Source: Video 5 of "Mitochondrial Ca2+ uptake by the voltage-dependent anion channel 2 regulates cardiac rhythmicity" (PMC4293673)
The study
The authors use zebrafish embryos, including tremblor mutants that lack a working heart sodium-calcium exchanger (NCX1h), to look for compounds and genes that affect calcium handling and heartbeat.

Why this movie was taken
It is the wild-type reference for companion movies of tremblor hearts with and without a test compound. It shows one heart of a live wild-type embryo, 1 day old by the caption (36 hours post fertilization in the methods). Heart muscle carries the calcium sensor GCaMP4.1 (myl7:gCaMP4.1; brighter when calcium rises). According to the methods, contraction was blocked with a tnnt2 morpholino, so that calcium could be imaged without movement. The picture is a computed heat map: the fluorescence of each pixel was normalized, so colours show relative signal, not raw brightness. No colour key is given. Single panel; black is background. Recorded at 30 ms per frame, but the file contains repeated frames, so its frame timing is uncertain. No clock or scale bar; chambers and orientation are not labelled.

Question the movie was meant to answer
How does the calcium signal change over time and across the wild-type heart, and is there any pattern to it?

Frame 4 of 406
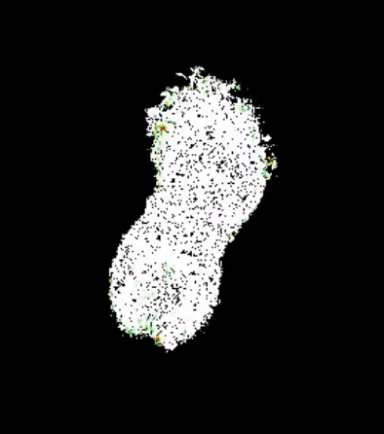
The embryonic heart at this stage is a looping muscular tube, and its outline here shows two swellings joined by a gentle waist, probably the atrium and ventricle meeting at the atrioventricular canal, though which is which cannot yet be told. In vertebrate hearts, pacemaker cells at the inflow end fire spontaneously and gap junctions pass the action potential from cell to cell. Each depolarization opens L-type calcium channels, and cytosolic calcium rises, with a contribution from the sarcoplasmic reticulum. SERCA and the sodium-calcium exchanger then clear it so that the cell can relax. Tremblor mutants lack that exchanger, so this wild-type heart sets the standard for orderly cycling. Knocking down tnnt2 removes troponin T, uncoupling calcium from force, so GCaMP changes should report calcium rather than movement.

At this moment, the myocardium is nearly uniform: both chambers and the waist share almost the same relative GCaMP level, with no front or gradient between them. Only scattered spots differ, mostly along the margins, where weak signal probably makes normalization noisy. The heart is therefore probably at rest between activations, but without a colour key a uniformly high state remains possible. Later frames should show which it is and where calcium changes first.

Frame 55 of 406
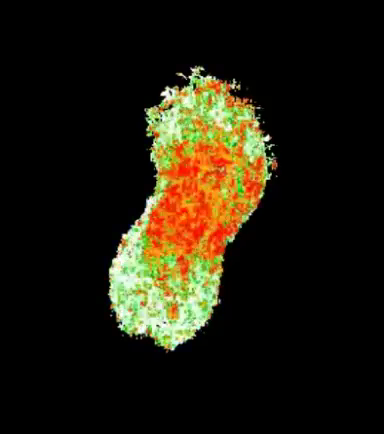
The heart has fired, and a wave of calcium is travelling along the tube. After a quiet period, GCaMP signal rises first at the free end of the smaller swelling, earlier along its margins than in its centre. It then fills that chamber, crosses the waist and now occupies much of the larger swelling, whose far end is only patchily raised. This order suggests that the first chamber is the atrium, with pacemaker cells at its inflow end, and that the second is the ventricle. It also supports reading the earlier uniform state as rest.

The advancing front fits action potentials passing through gap junctions, with L-type channels admitting calcium in each newly excited cell. The atrium is already returning toward rest while the waist and ventricle remain high, so clearance follows in the same order, probably through SERCA and NCX1h. The front never stops at the waist but slows there, to less than half its speed across the atrium and about a third of its speed in the ventricle, as expected if conduction is slower at the atrioventricular canal.

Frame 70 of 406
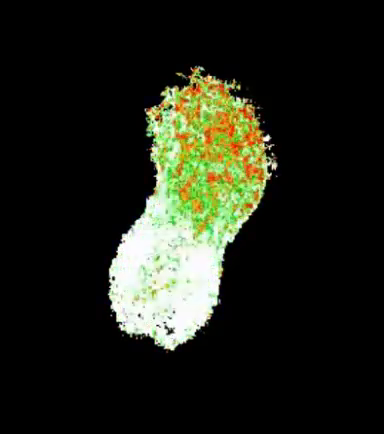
The wave has reached the far end of the presumed ventricle, and the heart is now recovering. The ventricle's remaining myocardium took up calcium quickly, so for a short time almost the whole chamber was high while the presumed atrium was nearly back to rest. The atrium is now almost uniformly low, and the waist has followed, its middle clearing last.

The ventricle is partway down: its GCaMP signal has become a patchwork of high and intermediate levels, lowest along the inner curve next to the waist. Unlike activation, this decline is not one clean front. The far end was the last to rise, yet it falls with much of the chamber. That fits recovery being set by each cell's own repolarization and calcium removal, probably through SERCA and NCX1h, although slow GCaMP unbinding may also stretch the decay.

In a beating heart, this offset would let the atrium relax while the ventricle ejects blood.

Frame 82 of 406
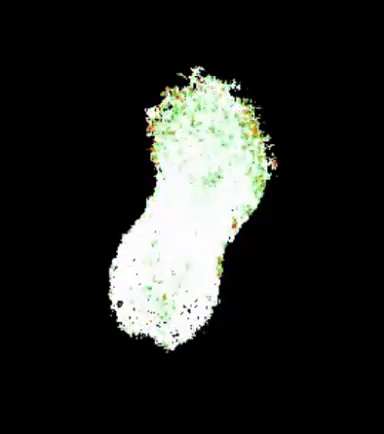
The ventricle has now removed most of its calcium load, bringing nearly the whole heart back to rest. Its GCaMP signal fell steeply at first, then slowed to a faint residue. That would fit calcium removal slowing as cytosolic calcium nears baseline, although sensor kinetics and the unknown colour scale could also shape the tail.

The myocardium beside the waist cleared first, then the chamber's centre, leaving the far end and outer curve slightly raised. This revises my last note: recovery is patchy, but it broadly follows the order of activation, as expected if cells excited earlier also repolarize earlier. The last bright margin spots may partly be normalization noise.

The atrium stays low and no second wave starts, so the recovering ventricle has not re-excited its neighbours. SERCA and NCX1h probably share this clearance. Tremblor hearts, which lack NCX1h, are described as calcium-overloaded and chaotically contracting (PMC8416314), and in the companion tremblor movie only small isolated spots flicker, with no wave crossing the heart. This rise and return to rest is therefore the key reference.

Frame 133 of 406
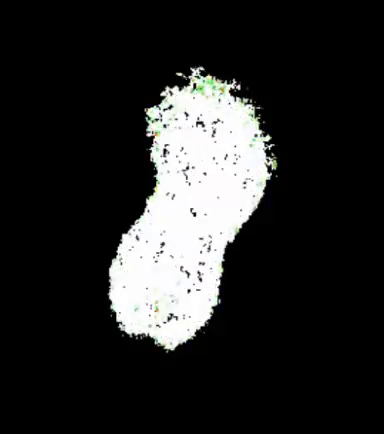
The heart completes its recovery and then rests between activations. The ventricle's far end and outer curve, last to be excited, lose most of their remaining GCaMP signal by about a third to halfway through the interval. Afterwards both chambers and the waist stay low. Pixels at the bottom of the normalized range appear first mainly in the atrium, then through the waist and ventricle, suggesting that baseline too is reached in activation order.

Small spots flicker near the presumed inflow end and at the ventricle's tip, but they neither persist nor spread, so they are probably noise rather than local calcium release or failed beats.

Beneath this quiet, SERCA has probably reloaded the sarcoplasmic reticulum, NCX1h has exported the calcium that entered, and L-type channels have recovered. Pacemaker cells may already be depolarizing toward threshold, which GCaMP need not reveal. Such a shared low state would leave the whole tube ready for the next wave.

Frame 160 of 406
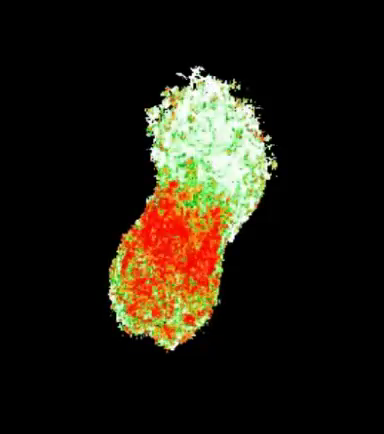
The heart has fired again from the same end, so the first wave was part of a repeating rhythm. GCaMP signal rises at the presumed inflow end, strongest along its margin, then fills the atrium, fitting a pacemaker there that reached threshold after the whole tube had rested. This wave is at a slightly earlier stage than the first was at frame 55; matched for stage, the two lie about 110 file frames apart.

The front crosses most of the atrium quickly, then advances less at each step as it enters the waist. Its oblique edge runs nearly parallel to the narrowest cross-section there, so the impulse enters almost square to the tube. Low-level signal next appears across almost the whole ventricle, strongest beside the waist. Conduction thus probably slows at the atrioventricular canal again, then spreads rapidly through the ventricle. In other work, the zebrafish canal expresses connexins that form low-conductance gap junctions (PMC8558220), and Cx40 is lacking there at 48 hours (PMC2430899).

The inflow end and atrial margins are already losing calcium while the waist peaks, so recovery again begins where activation began.

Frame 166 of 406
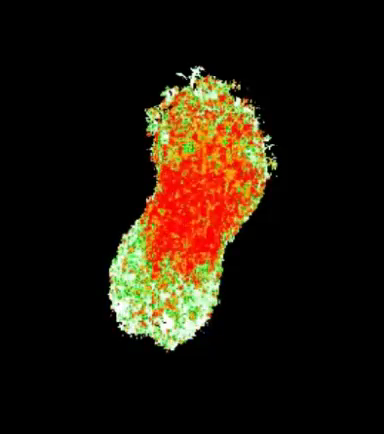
The ventricle is now taking up calcium from base to tip, as the impulse that lingered at the waist spreads through it. GCaMP signal first rises as a gradient, highest beside the waist and near rest at the far end. Soon almost the whole chamber is raised, with the tip and outer margin still patchy. Because distal cells begin rising before the base has peaked, conduction probably crosses the ventricle faster than any one cell completes its calcium rise. Repeated frames leave only two distinct steps here, so a sharper front could be missed.

Meanwhile the atrium recovers from its inflow end and margins, while the myocardium nearest the waist stays high. The canal remains high throughout, bridging late atrial and early ventricular activity, perhaps because its cells have prolonged transients.

The pattern now resembles frame 55, supporting a cycle of roughly 110 file frames and the same atrium-to-ventricle route.

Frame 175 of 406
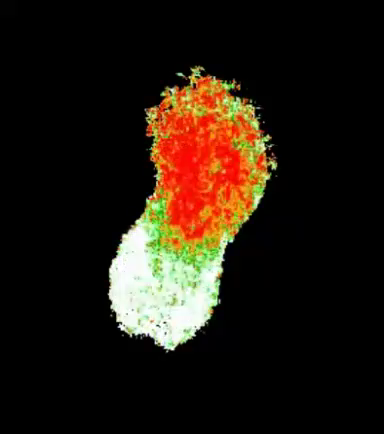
The impulse has now run the length of the ventricle, and the heart is already recovering behind it. GCaMP signal builds toward the tip until nearly the whole chamber is high. The tip is still gaining calcium when the base and outer curve begin to lose it. This overlap supports recovery following activation order, because each cell's calcium transient seems to run on its own clock once triggered.

The atrium nears rest from its inflow end, keeping a faint residue only in the cells nearest the waist. The canal then recovers from its atrial side, its inner-curve margin ahead of its centre. That central persistence may reflect longer transients in canal cells, but overlapping walls or out-of-focus light could also cause it.

Underneath, ventricular cells at the tip are probably still admitting calcium through L-type channels, while SERCA and NCX1h outpace entry nearer the base. Still-refractory cells behind the front would keep the impulse from turning back, and no returning wave appears.

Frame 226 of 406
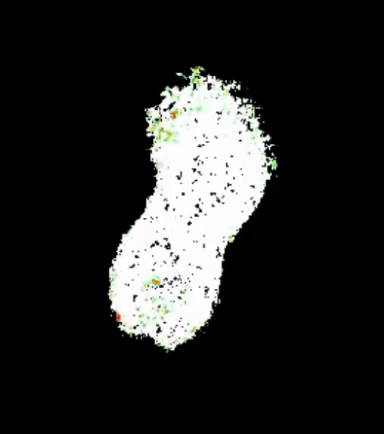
The ventricle has cleared its second calcium load, and the whole heart is resting again. GCaMP signal falls steeply through the canal and the base and centre of the ventricle, by about a third of the interval, while the tip and margins decline more slowly. This repeats the first recovery, so the tip's lateness is probably a property of the tissue, although weak signal at the edges may exaggerate it. The atrium's last faint residue, next to the canal, clears early in the interval.

Returning to a similar low state after two waves suggests that calcium balances from beat to beat. SERCA can only store calcium, so what enters through L-type channels must also leave the cell, probably mostly through NCX1h; without it, calcium would be expected to accumulate.

Faint spots recur near the inflow end, but they shift without spreading. Noise is likelier than pacemaker activity, and no new wave has begun.

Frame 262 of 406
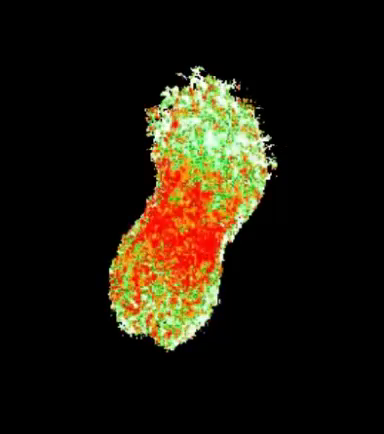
The pacemaker has started a third wave, so the heart is repeating an orderly cycle. Matched stages of the last two waves lie about 100 file frames apart, against 110 for the previous pair, so this cycle is shorter by roughly a tenth. Conduction from atrium to ventricle takes the same time as before, which places the change in the rest before firing.

GCaMP signal first rises faintly over the inflow half of the atrium, its centre as early as its rim, then fills the chamber quickly. Spots had flickered there throughout the rest, but with no gradual climb before the onset, which supports noise rather than a slow pacemaker build-up. The front then creeps through the waist before low-level signal spreads across most of the ventricle. This repeats the slow step at the canal. In other work, atrioventricular delay develops between 36 and 48 hours (PMC2430899), though other zebrafish hearts at 36 hours conducted evenly (PMC5747520).

The canal and adjoining ventricular base are now highest, while the atrium is already recovering from its inflow end and margins. Ventricular calcium entry, probably through L-type channels, thus overlaps atrial removal. The tip is no lower than parts of the middle, so ventricular spread is less strictly base-to-tip than I suggested, although edge noise may contribute.

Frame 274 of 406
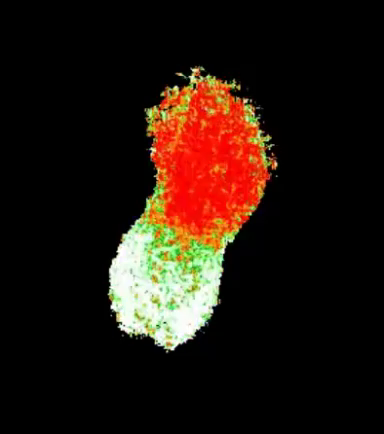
The ventricle is now activated almost as a unit while the atrium returns to rest, putting the chambers in opposite phases of the cycle. Once past the canal, the impulse raises GCaMP signal through the ventricular middle within a step or two, highest beside the waist, with the tip and some margins filling last. This restores the base-to-tip trend I weakened in my last note, although the front is broad rather than sharp. Nearly the whole chamber then stays high together, probably because action potentials outlast the crossing time and L-type channels keep admitting calcium, with slow GCaMP decay adding to the overlap.

The atrium clears from its inflow end and margins toward the canal, leaving a shrinking central remnant. The canal is only now falling from its atrial side, one margin ahead of its centre, as in the second wave. Nothing re-enters the recovered atrium. If this heart could contract, near-synchronous ventricular calcium would help the chamber squeeze as one while the atrium refilled.

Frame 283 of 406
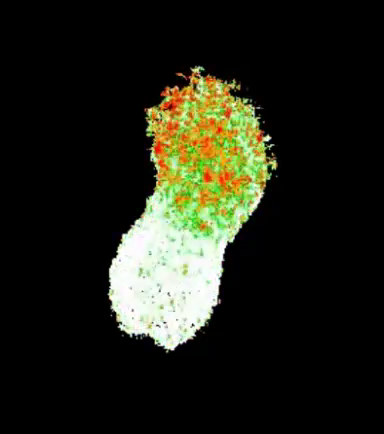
The ventricle has passed its calcium peak and is now recovering as a whole chamber. GCaMP signal dips only slightly at first, mainly near the waist, while the middle stays high. It then falls faster, leaving a patchwork of high, intermediate and low levels. This probably marks the end of the action potential plateau: once cells repolarize and L-type channels close, SERCA and NCX1h outpace entry. Clipping at the top of the scale could exaggerate the early hold.

The decline is broad because activation was nearly synchronous, but it is not uniform. The canal clears first, one margin ahead of its centre, followed by the ventricular base and part of the outer curve. Raised patches persist in the middle, along the opposite margin and near the tip, so recovery only loosely follows activation and may also reflect local differences in calcium removal.

The atrium reaches rest, and nothing re-enters it. A similar stage occurred around frame 70, two cycles earlier, so recovery keeps pace with the rhythm.

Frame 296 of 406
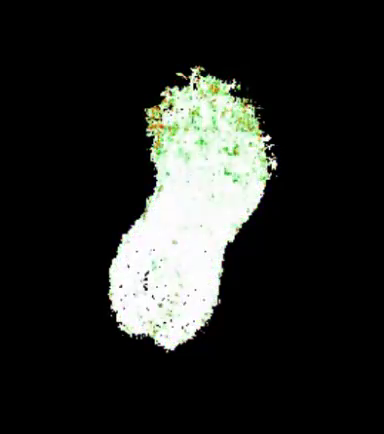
The ventricle clears most of its third calcium load, and this recovery now has a clear direction. GCaMP signal drops first around the canal and ventricular base, then through the middle, leaving modest patches toward the tip and both margins. My last note called this recovery only loosely ordered, but its later part runs from base to tip, as in the first two cycles.

The steep fall comes early and then slows, consistent with SERCA and NCX1h removing calcium quickly while it is plentiful and more slowly near baseline, though sensor kinetics may add to the tail. The tip reaches half-recovery only about 3 file frames after the base, matching the delay with which it was activated, so late arrival of the impulse can explain that part of its lag. Only the final residue lasts disproportionately long; removal may be slower there near baseline, although noisy edge signal could exaggerate this.

The atrium stays at rest, with only non-spreading flicker. In a beating heart, the ventricle would now be relaxing and able to refill.

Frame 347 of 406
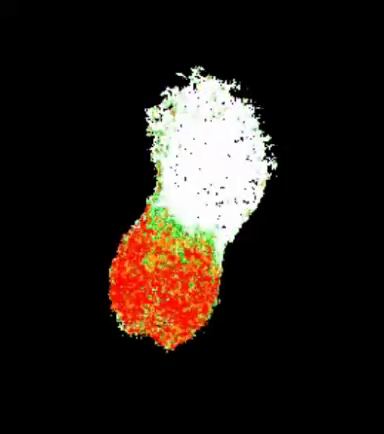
The pacemaker region has fired a fourth time, after the heart completed recovery and rested. The ventricle's last raised areas, at the tip and margins, clear early in the interval, and the tube then stays low apart from faint spots that do not spread.

This onset is clearly led by the rim: GCaMP signal first rises in small patches along the rim of the inflow end, with a weaker rise extending up one side of the atrium. In other work, the zebrafish pacemaker region begins as a large area at the venous pole and condenses to a ring by 48 hours (PMC7914448). A rim lead here, after a third wave that began over the whole inflow half, would fit a region still condensing. Over the next two steps nearly the whole atrium becomes high, so gap junctions probably recruit it quickly once the rim reaches threshold and L-type channels open.

The front now lies at the waist, graded and roughly parallel to the narrowest cross-section, while almost all the ventricle rests. That sharp contrast between chambers supports slower conduction at the canal. This wave follows the third by about 92 file frames, so the cycle has shortened again.

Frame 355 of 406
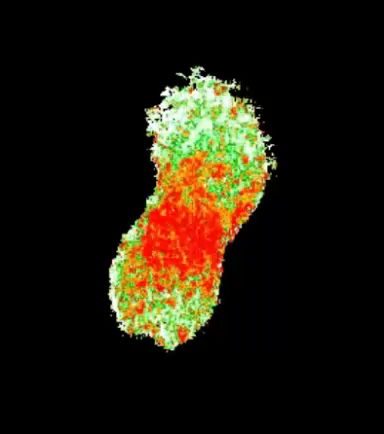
The impulse has crossed the canal and entered the ventricle, while the atrium begins to recover behind it. At first the front gains only a short distance through the waist while the ventricle stays low, which again supports slow conduction there. GCaMP signal then climbs into the ventricular base, leading along the inner curve, while the outer curve lags. By the next distinct step the base is high, the middle is intermediate and the tip is only weakly and patchily raised.

That lopsided entry amounts to about 2 file frames between the two sides, less than one distinct step. The front keeps roughly square to the canal as the tube bends, so the shorter path along the inner curve may explain most of it, without one side of the canal conducting sooner. The spread beyond the base is about three times faster than through the canal, probably reflecting better gap-junction coupling or stronger excitation.

The atrium loses calcium first at its inflow end and margins, while the canal and adjoining atrium stay high. This stage resembles frame 262, so the same route persists on a cycle of about 93 file frames.

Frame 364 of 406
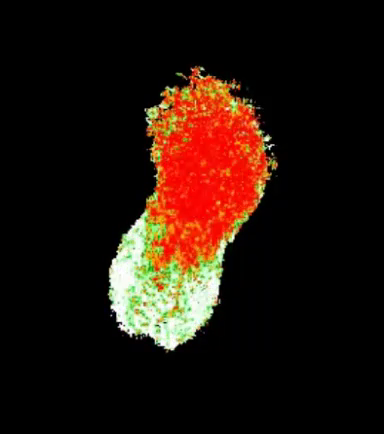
The ventricle fills with calcium from base toward tip over about three distinct steps, while the atrium empties. GCaMP signal first becomes intermediate through the middle and weaker at the tip, then the middle reaches high levels, and finally almost the whole chamber is raised. The outer curve, which lagged at entry, has caught up, and the patchiest myocardium is now along the inner-curve margin near the tip. The lopsidedness seen at frame 355 is therefore a feature of entry. Gap junctions probably even out the front as it spreads, while L-type channels continue admitting calcium behind it.

The atrium falls close to baseline from its inflow end and margins, keeping only sparse central flecks. Its border with the high canal stays fairly sharp, again suggesting later activation or longer transients in canal cells. The canal now begins to recover at its atrial side, ahead on the margin continuous with the ventricle's inner curve. That margin was excited only 1 to 2 file frames before the centre, too little to explain its clear lead in recovery, so transients are probably shorter along the margin, or weak edge signal makes them look so.

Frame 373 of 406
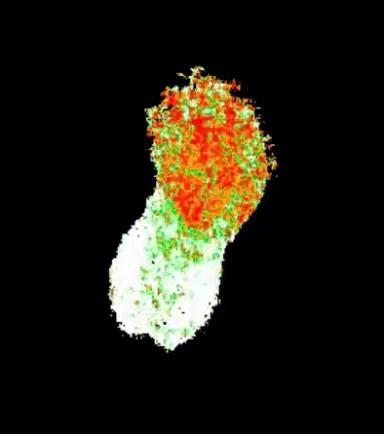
The ventricle passes from its calcium peak into recovery, while the canal empties ahead of it. GCaMP signal first falls along the canal's inner-curve margin and atrial side, leaving a raised central core that is mostly cleared by the next distinct step. The core trails that margin by about 5 to 9 file frames, although it was excited only 1 to 2 later. Its transients therefore seem longer, perhaps because canal cells have prolonged action potentials, or because two walls overlap there.

The ventricle holds high for a step, and its inner margin near the tip remains the patchiest part. Its outer curve then begins to fall, and soon the whole chamber is a patchwork, probably as action potentials end, L-type channels close, and SERCA and NCX1h outpace entry. The tip already contains low patches while the central base and middle remain higher, so this early decline is not simply base-to-tip, although weak edge signal adds noise.

The atrium is almost uniformly at rest apart from sparse flecks, with no re-entry. The stage resembles frame 283, so recovery again keeps pace with the rhythm.

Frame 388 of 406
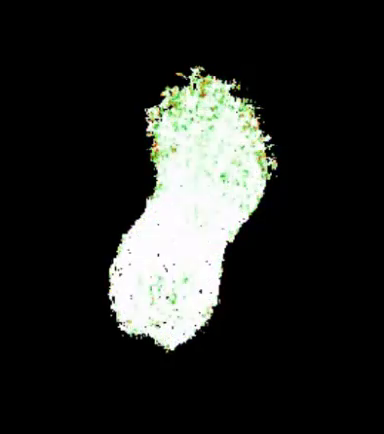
The ventricle removes most of its fourth calcium load, and the heart is nearly back to shared rest. GCaMP signal falls first in the ventricular base beside the canal while the middle and tip stay higher, then drops through the middle, leaving residue at the tip and both margins. The base-to-tip trend I doubted at frame 373 therefore emerges once the steep decline begins, as in earlier cycles. The base and middle are now near baseline, while the tip and the inner margin near it hold about a fifth of their peak; they passed half-recovery only about a step after the base, so what lasts is mainly a tail, which weak edge signal may exaggerate.

The drop is steep over a few distinct steps and then slows, probably as SERCA and NCX1h run short of cytosolic calcium, with sensor kinetics stretching the tail.

The canal finishes clearing, and flecks in the resting atrium shift without spreading. Four waves have now each been followed by recovery without re-entry, the orderly cycling this wild-type reference was meant to show.

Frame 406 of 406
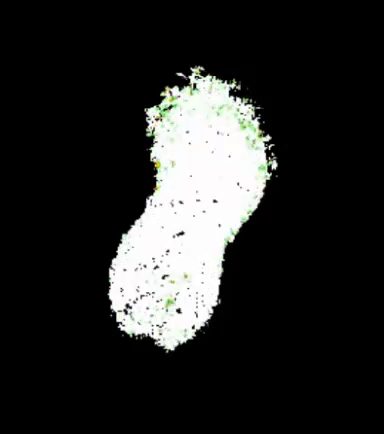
The heart completes its fourth recovery and the movie ends with both chambers near shared rest. The ventricle's middle clears first, while GCaMP signal lingers at the tip and along both margins before fading to faint flecks. The inner margin near the tip shows the brightest residue, but it finishes with the tip and outer margin, about 10 file frames after the base. The tip was activated only about 4 frames after the base, so the last part of clearance may be slower there, though weak edge signal contributes. Pixels at the bottom of the normalized range appear first in the atrium and later in the waist and ventricle, as after each previous wave, supporting my frame 133 idea that baseline follows activation order.

Flecks in the atrium come and go without spreading, and no fifth wave starts; at roughly 90 file frames per cycle, none is due yet. SERCA is probably refilling the sarcoplasmic reticulum while NCX1h exports the calcium that entered. The wild-type pattern is thus four ordered waves from atrium to ventricle, slowed at the canal and each followed by recovery; the companion tremblor movie shows no such waves.

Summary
The embryonic heart works as a pacemaker-driven tube in which each activation triggers a calcium rise that then has to be cleared. It begins at rest (frame 4), then four waves run from the presumed atrium to the presumed ventricle; comparable stages appear near frames 55, 160–166, 262 and 355. GCaMP signal rises first at the inflow end, led by its rim in three waves (clearest just before frame 347) but not the third, which fits a pacemaker region there; it then fills the atrium. The front slows at the canal to less than half its atrial speed and about a third of its ventricular speed, then spreads quickly through the ventricle, mainly base to tip.

The atrium recovers while the ventricle is high. The ventricle then clears patchily, its tip and margins last (frames 82, 226, 296 and 388–406), and the tube rests before firing again. Calcium transients are shortest at the inflow end and longest in the canal. Gap junctions and L-type channels probably carry and trigger the wave, with SERCA and NCX1h clearing calcium; none was tested here. Each image is held for three file frames, so relative timing is sound, but whether images were dropped is unknown.

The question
The movie clearly answers the question for this heart: calcium cycles in a repeating, travelling pattern. Each wave starts at one end, fills the atrium, crosses the canal and fills the ventricle; recovery broadly follows the same route. Frames 160, 262 and 355 show the same direction in three cycles, frame 55 adds the first, and frames 4, 133 and 406 show shared rest. No extra, reversed or re-entrant wave was seen.

Relative timing is answered: intervals are about 110, 100 and 93 file frames (37, 33 and 31 images), while the impulse takes about 17 file frames from inflow end to mid-ventricle every time. At 30 ms per image the intervals would be 1.1 to 0.9 s, slower than the 2 Hz reported for 36–52 hour embryos at 24 °C (PMC5747520), so seconds remain uncertain. Per-pixel normalization hides regional differences in absolute calcium, and chamber identity is inferred. The companion tremblor movie shows only isolated flicker and no wave, and the efsevin-treated one shows travelling waves again, which links NCX1h loss to the failure without showing how.

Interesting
1. The canal's centre stays high longer than its margins. In the fourth wave it trails the inner-curve margin by about 5–9 file frames in recovery (frames 364–373) but only 1–2 in activation. Canal cells may have longer transients, yet two overlapping walls or weak edge signal could mimic this. The front's slant at the waist (frames 160 and 347) is close to the canal's own cross-section, so it need not mean that one side conducts sooner. Confidence is moderate. Optical sections through the canal, with voltage imaging, could test it.

2. The ventricular tip and both margins keep a faint residue late in recovery (frames 296, 388 and 406). Half-recovery there lags the base about as much as activation did, so transients are not longer overall; only the tail is. Slower calcium removal near baseline is possible. Confidence is low, because resting signal is noisiest there. Regional decay constants from raw fluorescence would help.

3. The cycle shortens by roughly 8–9% each beat while conduction time stays constant, so the rest before firing shrinks rather than the playback changing. The efsevin-treated tremblor heart also shortens its cycle (about 144 then 132 file frames). The pacemaker may be accelerating as recording begins, perhaps from illumination, since stronger laser light raises zebrafish heart rate (PMC5747520). Confidence is high for the shortening here and low for the cause. Longer, timestamped recordings at controlled temperature and varied light dose could test it.

